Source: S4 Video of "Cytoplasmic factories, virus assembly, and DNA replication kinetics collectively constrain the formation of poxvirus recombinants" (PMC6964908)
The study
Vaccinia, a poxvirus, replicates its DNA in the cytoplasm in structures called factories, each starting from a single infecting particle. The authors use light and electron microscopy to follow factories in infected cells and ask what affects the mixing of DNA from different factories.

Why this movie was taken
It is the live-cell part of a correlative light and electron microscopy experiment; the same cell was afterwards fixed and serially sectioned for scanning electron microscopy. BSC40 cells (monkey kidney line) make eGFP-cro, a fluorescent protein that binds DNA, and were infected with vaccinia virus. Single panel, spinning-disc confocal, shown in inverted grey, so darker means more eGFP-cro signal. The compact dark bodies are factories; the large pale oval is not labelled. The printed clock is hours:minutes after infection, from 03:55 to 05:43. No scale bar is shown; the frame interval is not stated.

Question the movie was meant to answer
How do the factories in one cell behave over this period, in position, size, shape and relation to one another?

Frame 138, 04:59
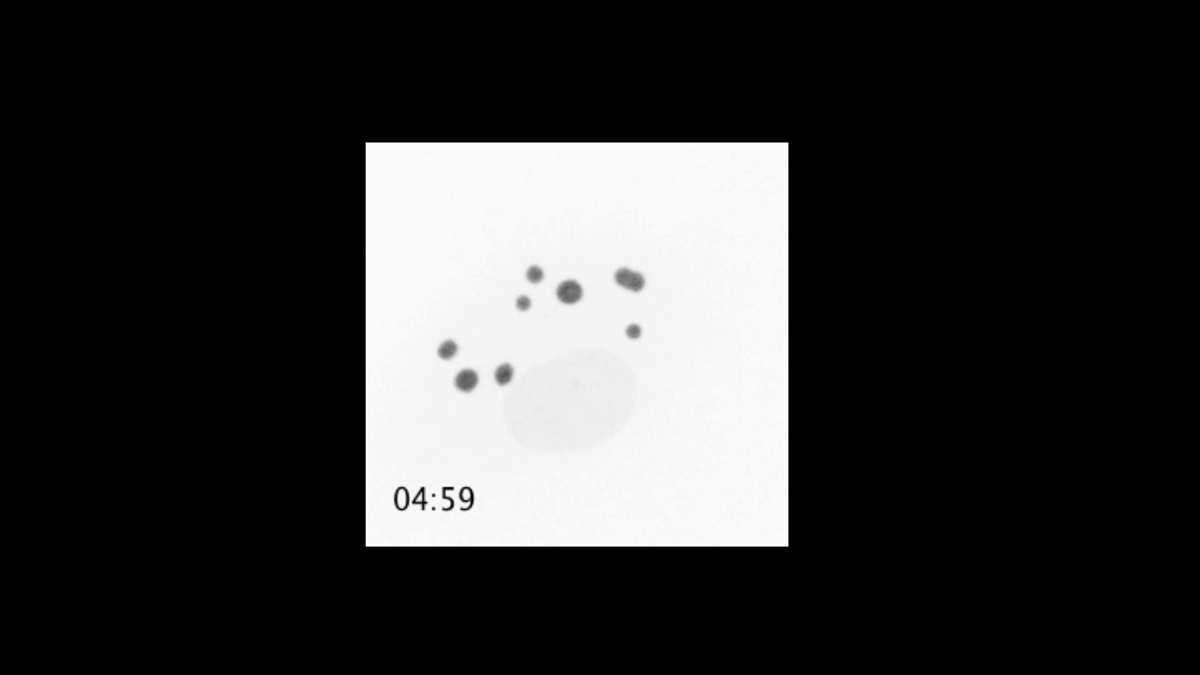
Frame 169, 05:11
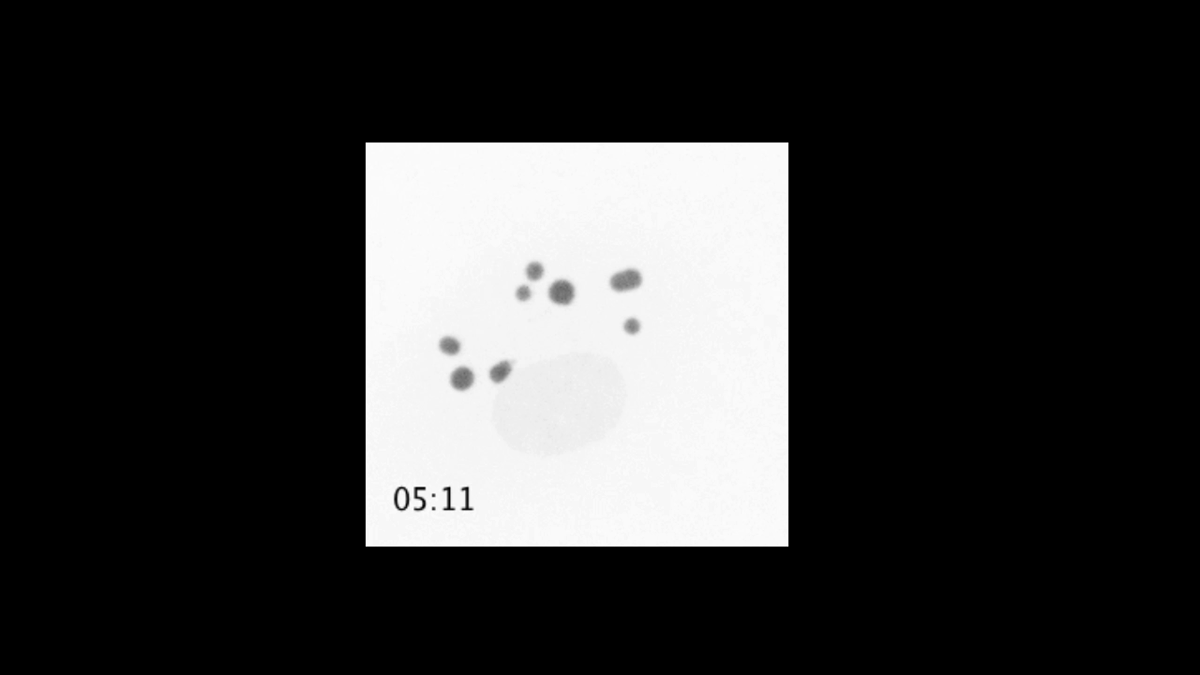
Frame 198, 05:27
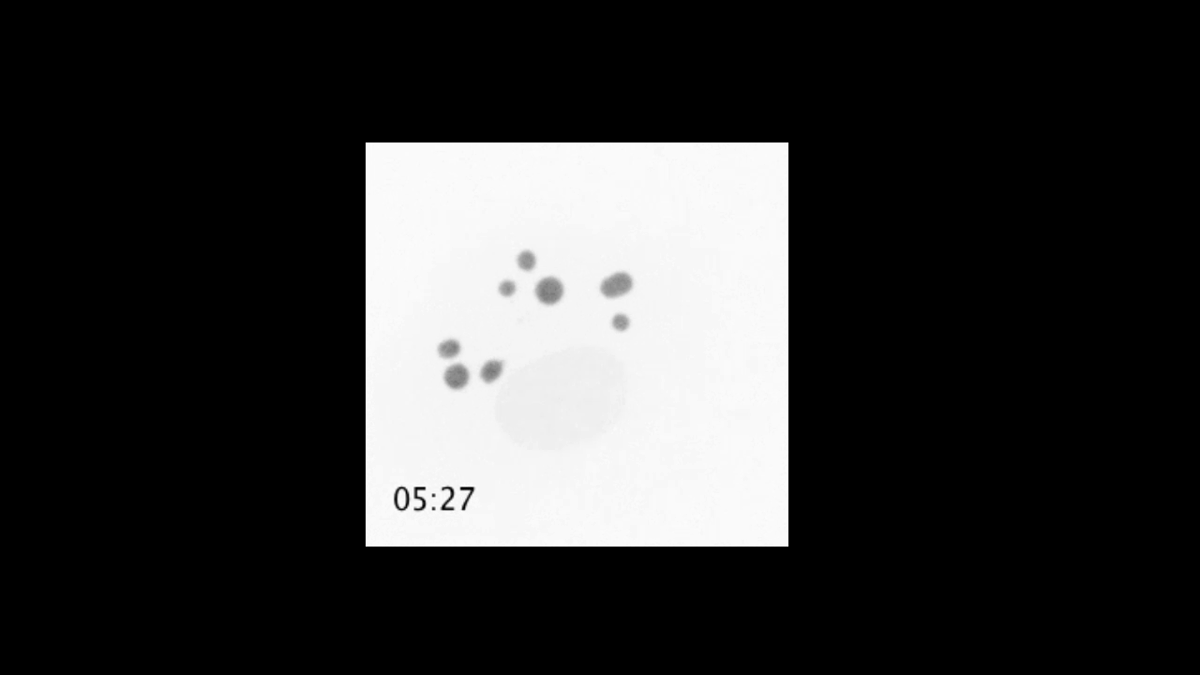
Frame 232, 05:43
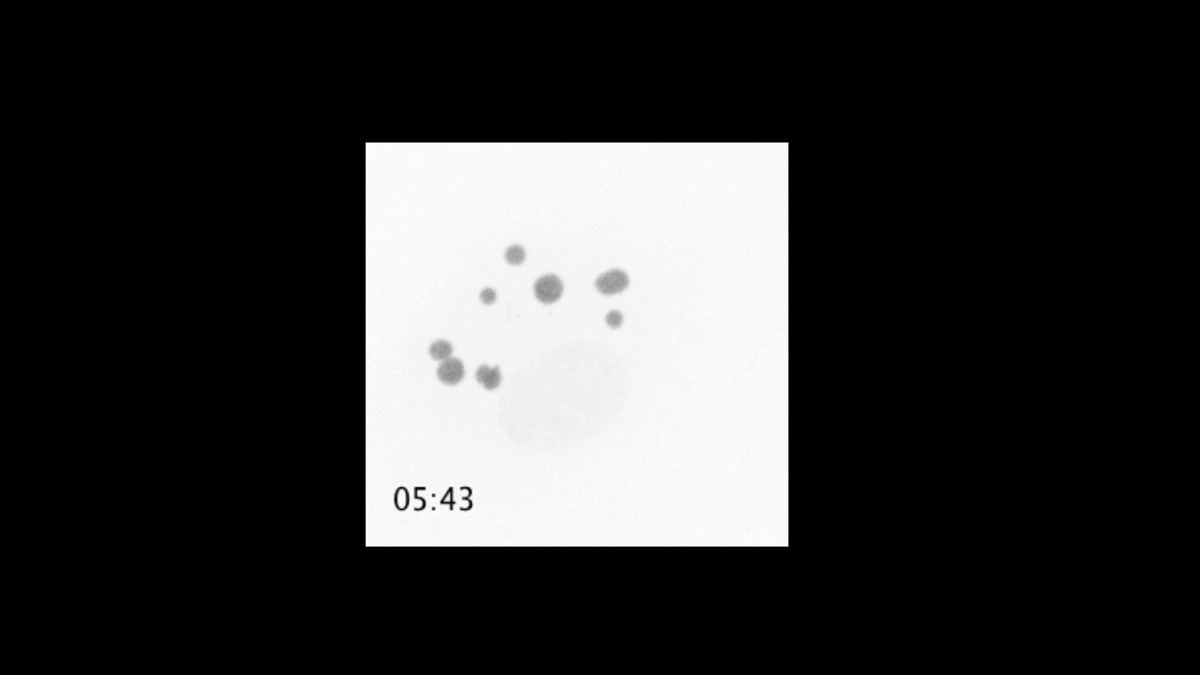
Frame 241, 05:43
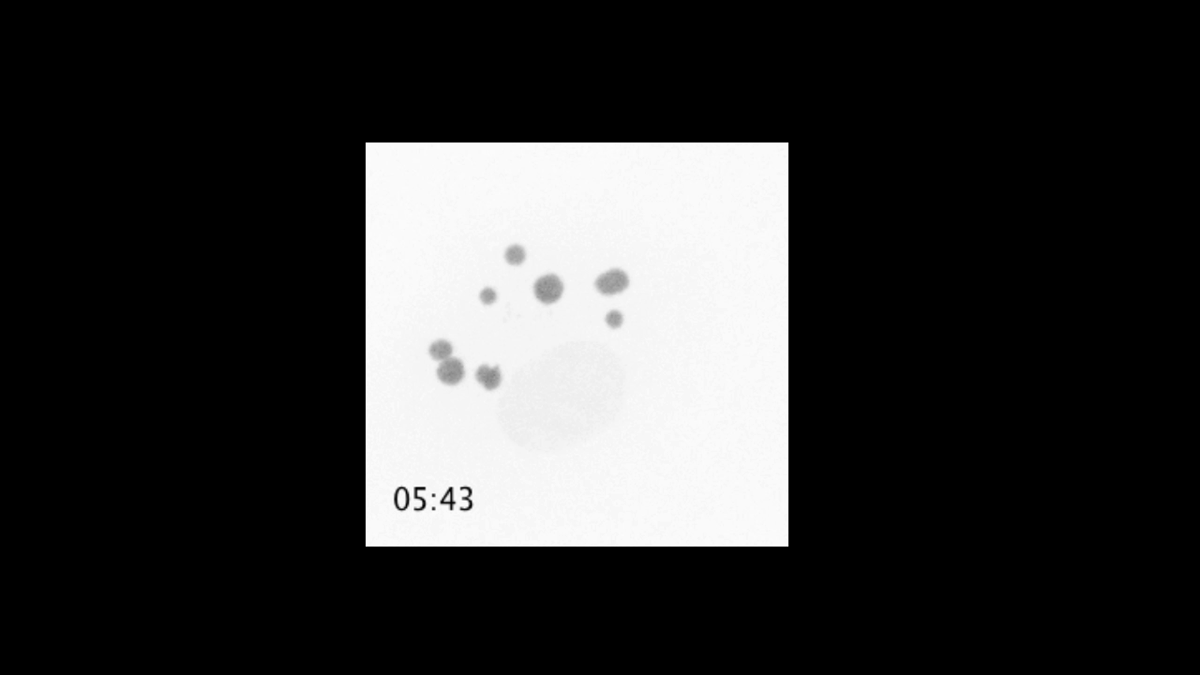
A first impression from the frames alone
A point on the perinuclear pair keeps its direction for about 40 minutes while the body behind it changes shape. Seen: from 05:03 the pair has a small point directed along the nearby nuclear edge. It becomes a tapering tail by 05:11, shortens to a point by 05:27 and is still on about the same side at 05:39 and 05:43. Meanwhile the body goes from long oval to stubby to angular to lobed. Before 05:03 this pair appeared to roll freely. Inference: the tip may have become anchored to the nuclear envelope, perinuclear ER or a microtubule, so the body deforms around a fixed point. That would turn a rolling pair into a stretched one and show that factory DNA can bear tension. A third small factory or an out-of-focus flap is the main alternative.

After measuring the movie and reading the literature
A persistent small tip on two joined factories
In one infected cell, one pair of touching poxvirus DNA factories carries a tiny glowing point that faces the same way for about 40 minutes, but the point travels with the pair and stays over a micrometre from the nucleus, so it is not fixed to the nuclear edge, and what it is made of is unknown.

Two tests came out against the first reader's idea, and the tests of what the tip is made of cannot be run on this movie.

One pair of joined factories in one cell carries a small DNA-positive point. It protrudes beyond every other body measured in the same image in 10 of 11 images from 05:03 to 05:43, failing at 05:07, and is absent in 7 of 7 images before. One control in 157 gave a large value, at 04:31, which I did not trace. Its direction holds at 43 degrees, SD 6. The observation is confirmed for this pair only.

The contrast with a changing body is narrower than stated. In the first seven images the point lies on the body's own long axis, so a steady body explains a steady tip. The last four separate them, the first three modestly. The clear one is 05:43, with lobes along 144 degrees and the point at 48-57 depending on method. The paper's 5:46 panel agrees.

First test: an anchored tip should move less than the body relative to the nucleus. It does not (SD 4.0 against 4.1 px with rotation removed). Second test: it should reach or point at the rim. It stays about 1.2-2.3 um away and runs along it. Nuclear anchoring is therefore not supported. Tension is not measurable, and a microtubule or ER strand remains possible but untested.

The source paper sectioned this pair. The lower factory holds mitochondria and ER and contacts at least two microtubules, but published sections and model show no pointed extension. This counts against a viroplasm extension, weakly, because the upper factory was only partly captured and panel rotation is unknown. An uncollided factory of the same cell is round to oval (S1 Fig).

A faint satellite beside another pair closes in by 04:43 and is gone at 04:47. That makes a third small body plausible here, though none is seen arriving and merging was not shown. A third body or a short extension, together, is my best reading at about 60%; strand attachment about 25%.

Nearest known work is the source paper itself, which shows the tip without comment; what is new is its time course and the evidence against a nuclear anchor. No repeat was found in S2 or S3 by eye; the measured test failed on S3 and S1 was not testable. Literature searches were limited to open titles and abstracts. Matching the upper sections to the 5:46 image would decide it.

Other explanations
1. Fixed to the nuclear envelope, about 5%. This test came out against it: gap about 1.2-2.3 um, tangential direction, tip as mobile as the body; about 3 um of cytoplasm next to the nearby dark body in the one Fig 8C section (rough reading). For: proximity only.
2. Drawn along or attached to a microtubule or ER strand, about 25%. For: EM of this pair has ER and at least two contacting microtubules, drawn at about 35-40 deg (my reading). Against: Fig 9B is rotated relative to 9A, so Fig 11 angles may not match the movie; the microtubules lie at the bottom of the model, with no extension along them. Untested: no label, no drug. Tension is not measurable.
3. Smaller partner seen tapering, about 7%. For: tip and body axis coincide 05:03-05:27 (7 of 11 images). Against: at 05:43 the lobes lie at 144 deg with the tip still at 48-57.
4. Artefact, about 3%. Against: 10 of 11 images, other bodies negative, and the paper's 5:42 and 5:46 panels show it. For: size near the optical limit.

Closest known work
Nearest: PMC6964908 (source, opened). Same pair; tip visible in two panels, unremarked; entrained ER, mitochondria and microtubules reported. New here: the tip's onset, duration and direction over 11 images, its movement with the body, and the test against nuclear anchoring.
PMC4985154 (2016, same group; opened, keyword passages only): live factory fusion; nothing on tails or microtubules in the passages returned.
PMC12633886 (2025, H5 condensates; opened, keyword passages only): factory assembly by condensates; nothing on tails in the passages returned.
PMC5498545 (rabies Negri bodies; abstract only): material leaves factories along microtubules; here nothing is seen to leave.
PMC11125917 (rotavirus viroplasms; abstract only): cytoskeleton governs position and coalescence; different virus.

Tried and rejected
First contour script failed, rewritten. First outline script returned nothing, rewritten. S3 part of a check not usable. Nuclear anchoring tested in three frames of reference: rejected. Halo bumps at 04:43 and 04:51 as an earlier start: not supported by the outline test. Microtubule angle in Fig 11C as a match: dropped, panel rotation unknown. Upper-left satellite as the source of the tip: no image links them. Tip as simple blur of the body: other bodies negative.

